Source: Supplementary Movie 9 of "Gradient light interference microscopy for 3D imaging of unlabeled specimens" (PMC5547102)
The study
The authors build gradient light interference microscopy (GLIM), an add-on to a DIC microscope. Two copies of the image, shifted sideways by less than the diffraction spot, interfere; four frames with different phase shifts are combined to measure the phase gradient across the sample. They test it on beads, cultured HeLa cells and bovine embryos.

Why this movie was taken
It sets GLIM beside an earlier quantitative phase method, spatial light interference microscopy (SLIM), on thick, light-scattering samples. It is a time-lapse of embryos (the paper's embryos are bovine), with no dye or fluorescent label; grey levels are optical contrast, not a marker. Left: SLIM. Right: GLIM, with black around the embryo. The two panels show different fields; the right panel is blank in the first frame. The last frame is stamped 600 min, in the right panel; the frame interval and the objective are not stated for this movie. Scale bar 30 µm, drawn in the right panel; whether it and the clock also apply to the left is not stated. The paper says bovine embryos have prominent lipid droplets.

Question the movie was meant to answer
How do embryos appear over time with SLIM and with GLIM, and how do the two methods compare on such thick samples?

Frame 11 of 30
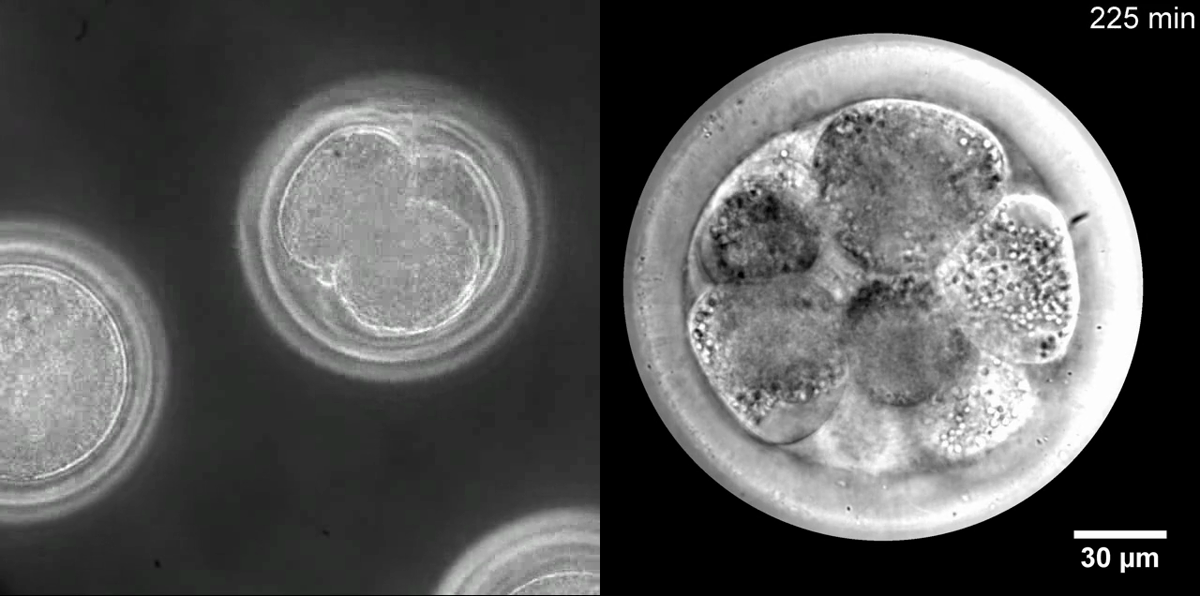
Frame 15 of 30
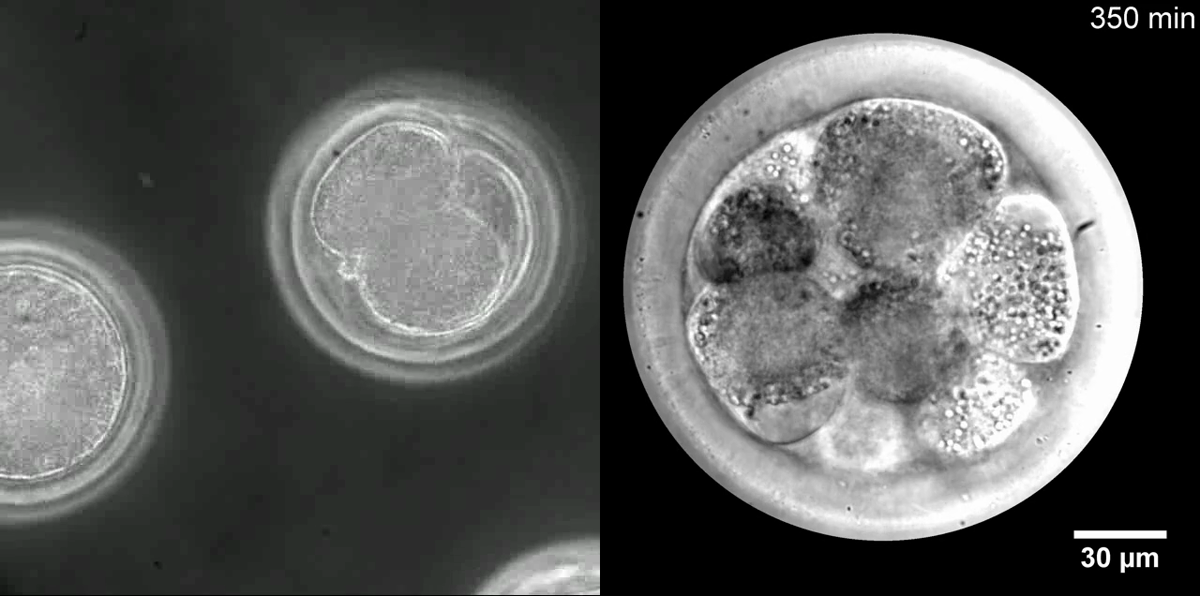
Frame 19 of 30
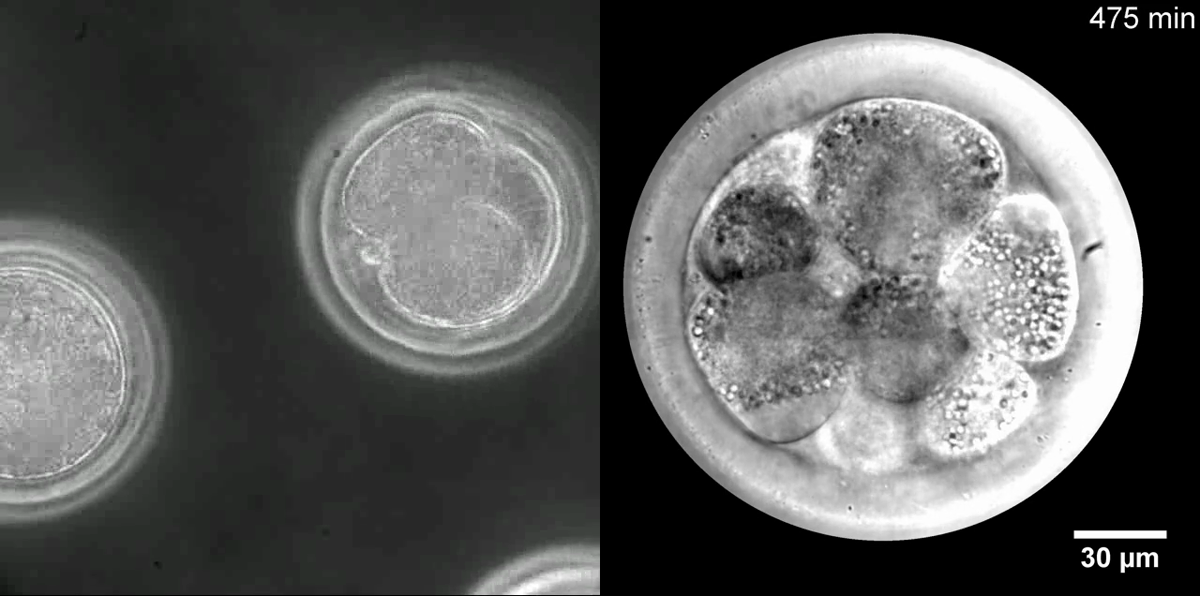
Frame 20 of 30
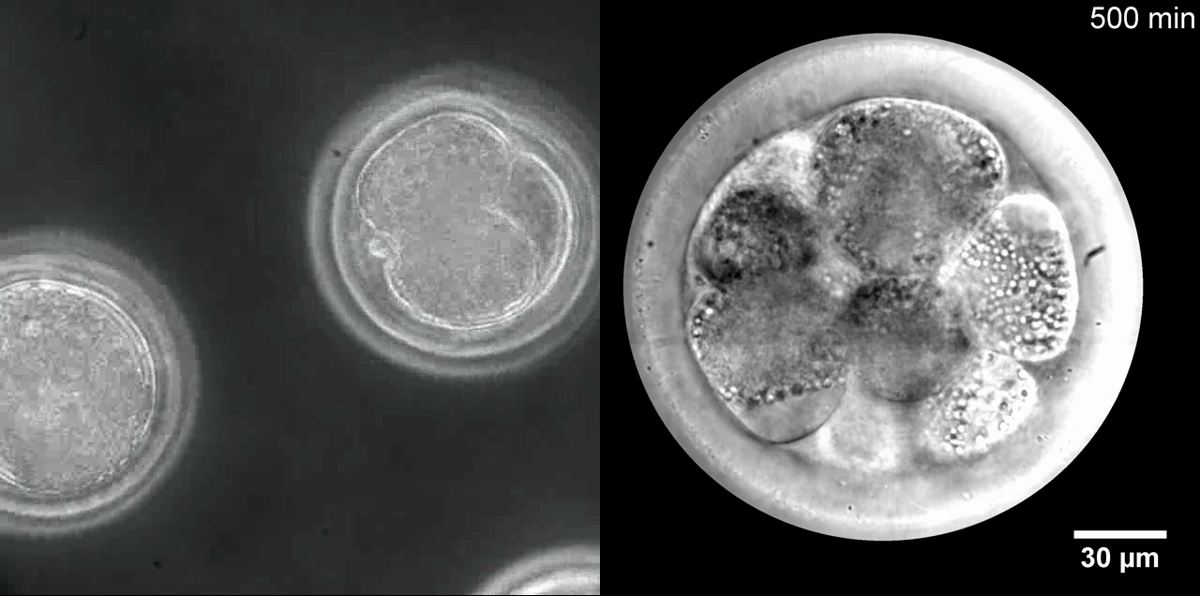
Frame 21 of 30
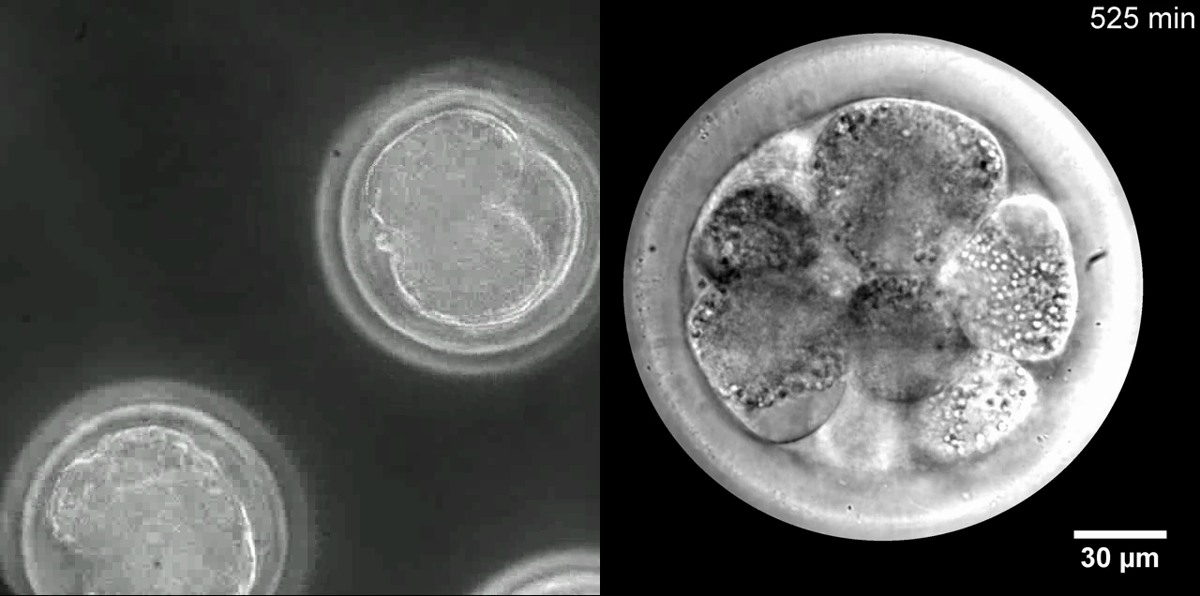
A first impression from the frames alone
The whole droplet population swings from one end of a blastomere to the other, then stays polarised, without division. Seen: droplets press into one end by about 225 min, then that end clears and the opposite end fills, mostly between 300 and 325 min. The cleared cap persists and is larger and sharper at 600 min, while the cell outline hardly changes. Inference: a collective reversal followed by stable asymmetry looks more like a change in cytoskeletal organisation (for example centrosome or nucleus relocation, or a cortical flow) than random stirring. The cap could hide a nucleus that pushes droplets aside. Tilt, buoyancy or a focus change could contribute, but the clear zones in other cells face different ways.

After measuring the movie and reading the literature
Fat droplets slowly redistribute inside one cow-embryo cell
In one of six measured cells of a cow embryo, as seen in a single focal slice, fat droplets thinned out of part of the lower end for about two and a half hours, came back over about 100 minutes, and a droplet-free cap at the upper end slowly grew, without the cell dividing; this is a modest shift, not a swing from end to end.

First, what is missing. The film is one focal slice. Without z-stacks over time nobody can say whether the whole droplet population moved, and nothing marks nucleus, centrosome or cytoskeleton. The proposed cause is untested.

What is seen is real but smaller than described. I used Supplementary video 4, the same sequence at full size. In the right-hand blastomere, droplets thin from the lower-left part between 150 and 300 min, to 0.54-0.63 of the cell's mean texture. They return gradually, reaching 0.91 at 375 min. The texture centroid moves about 3 um in a cell about 55 um long. The polarity index goes from about 0.3 to about 0 and then to about 0.5, where it stays; moving the mask does not change this course. A droplet-free cap at the upper end grows from 58 to about 200 um2.

The droplets never swing to the upper end. That cap is already clear by 75-100 min, so at 225 min they form a middle band. The cell leaned to the lower end before the event as well.

Nor is it clearly exceptional. Measured the same way along each cell's best axis, the total excursion is 0.53 here, and 0.55, 0.48 and 0.45 in three neighbours. Only the step between 300 and 400 min is largest here, 0.44 against at most 0.28. That is 1 of 6 cells, chosen because it looked striking.

Drift and a sudden focus change are unlikely: the zona stays registered and its dust does not jump. Tilt is unlikely because caps face different ways. A roll of this cell or flow through the slice is not excluded. Its bright/dark droplet balance changes, and droplets flip contrast through focus, although this balance does not track the polarity index. Droplets cannot be followed between frames.

Caps occur in 2 of 6 cells here, and in one clear blastomere of a second embryo, in video 3. There the opening is strong, but the refilling is weak once contrast is normalised, and a second cell showed no clear change.

My reading is ordinary slow rearrangement of cytoplasm between divisions. The paper reports internal transport in general and shows this embryo once without comment. The nearest opened study follows droplets in mouse embryos: they move constantly, fast enough for this shift, dependent on actin and microtubules, but without coordination between regions. What remains new is a single cow-cell example and the caps. A z-stack series with lipid and chromatin labels would decide it.

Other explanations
(a) The cell, or its contents, rolls or moves through the focal slice (about 27%). FOR: bright/dark droplet balance changes in this cell (skew -0.27 at 250 min, +0.20 at 525 and +0.19 at 600), and the lower-left part swings from 0.57 at 300 to -0.13 at 325 min, though it is noisy throughout; the paper says droplets flip contrast through focus; the lower-right neighbour's edge sharpens in the same period, and its own index steps by -0.28. AGAINST: whole-cell skew does not track the index (rho 0.34, p 0.10 overall; -0.31, p 0.30 around the event); outline stable. A z-stack is needed; cannot be excluded.
(b) A nucleus in the cap pushing droplets aside (about 6%). AGAINST: no round envelope or nucleolus seen. Not excluded.
(c) Tilt or buoyancy in the plane (about 4%). AGAINST: the right and left caps face different ways; cells do not shift together.
(d) Whole-image focus change, drift, display or splicing (about 3%). AGAINST: steady registration and dust at the event. FOR, in part: one dust patch sharpens over the film (5.2 to about 10), so slow focus drift is possible. The missing 275 min frame makes movie 9 look faster.
Stress or early arrest is a possible background: no cell was seen to divide in 10 h, and the video 3 embryo later degenerates.

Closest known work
Nearest opened: PMC3238212 (passages), label-free time-lapse of lipid droplets in mouse embryos. Same: droplets move continuously and aggregate, about 233 nm/min, slowed by nocodazole and cytochalasin D; so a 3 um population shift over hours needs nothing unusual. Differs: mouse; droplets described as uniformly distributed up to morula; movement not coordinated between regions; no droplet-free caps in the passages read. Left as new: one cow blastomere whose droplets thin from and refill one end, and droplet-free caps in three blastomeres of two cow embryos.
PMC5547102 (source, passages opened): see above.
PMC10217358 (passages opened): cow and pig droplet amounts by stage; no live movement inside a blastomere in the passages read.
Not opened, search summaries only: PMC8620661 (halo of human zygotes); PMC4895713 (droplets drift to one cell end in a fungus when transport fails); PMC5945782 (live cow nuclei).

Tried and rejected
Spot counting in movie 9: too crowded, no clear swing. Block-matching flow: little above the far-frame level until after about 400 min; no velocity claimed. Six-cell null: went against "exceptional"; total excursion matched in other cells, only the 300-400 min step is largest. Focus proxy by skew: no correlation with the index, but cannot exclude z motion. Left crescent in a fixed polygon: flat, no growth; an automatic peak finder failed in several frames by picking the search limit; the profiles themselves show the front retreating. Video 3 second cell: no clear cap change. Video 3 refill: weak after normalising. Ten searches found no paper on this event; search covers open titles and abstracts only.

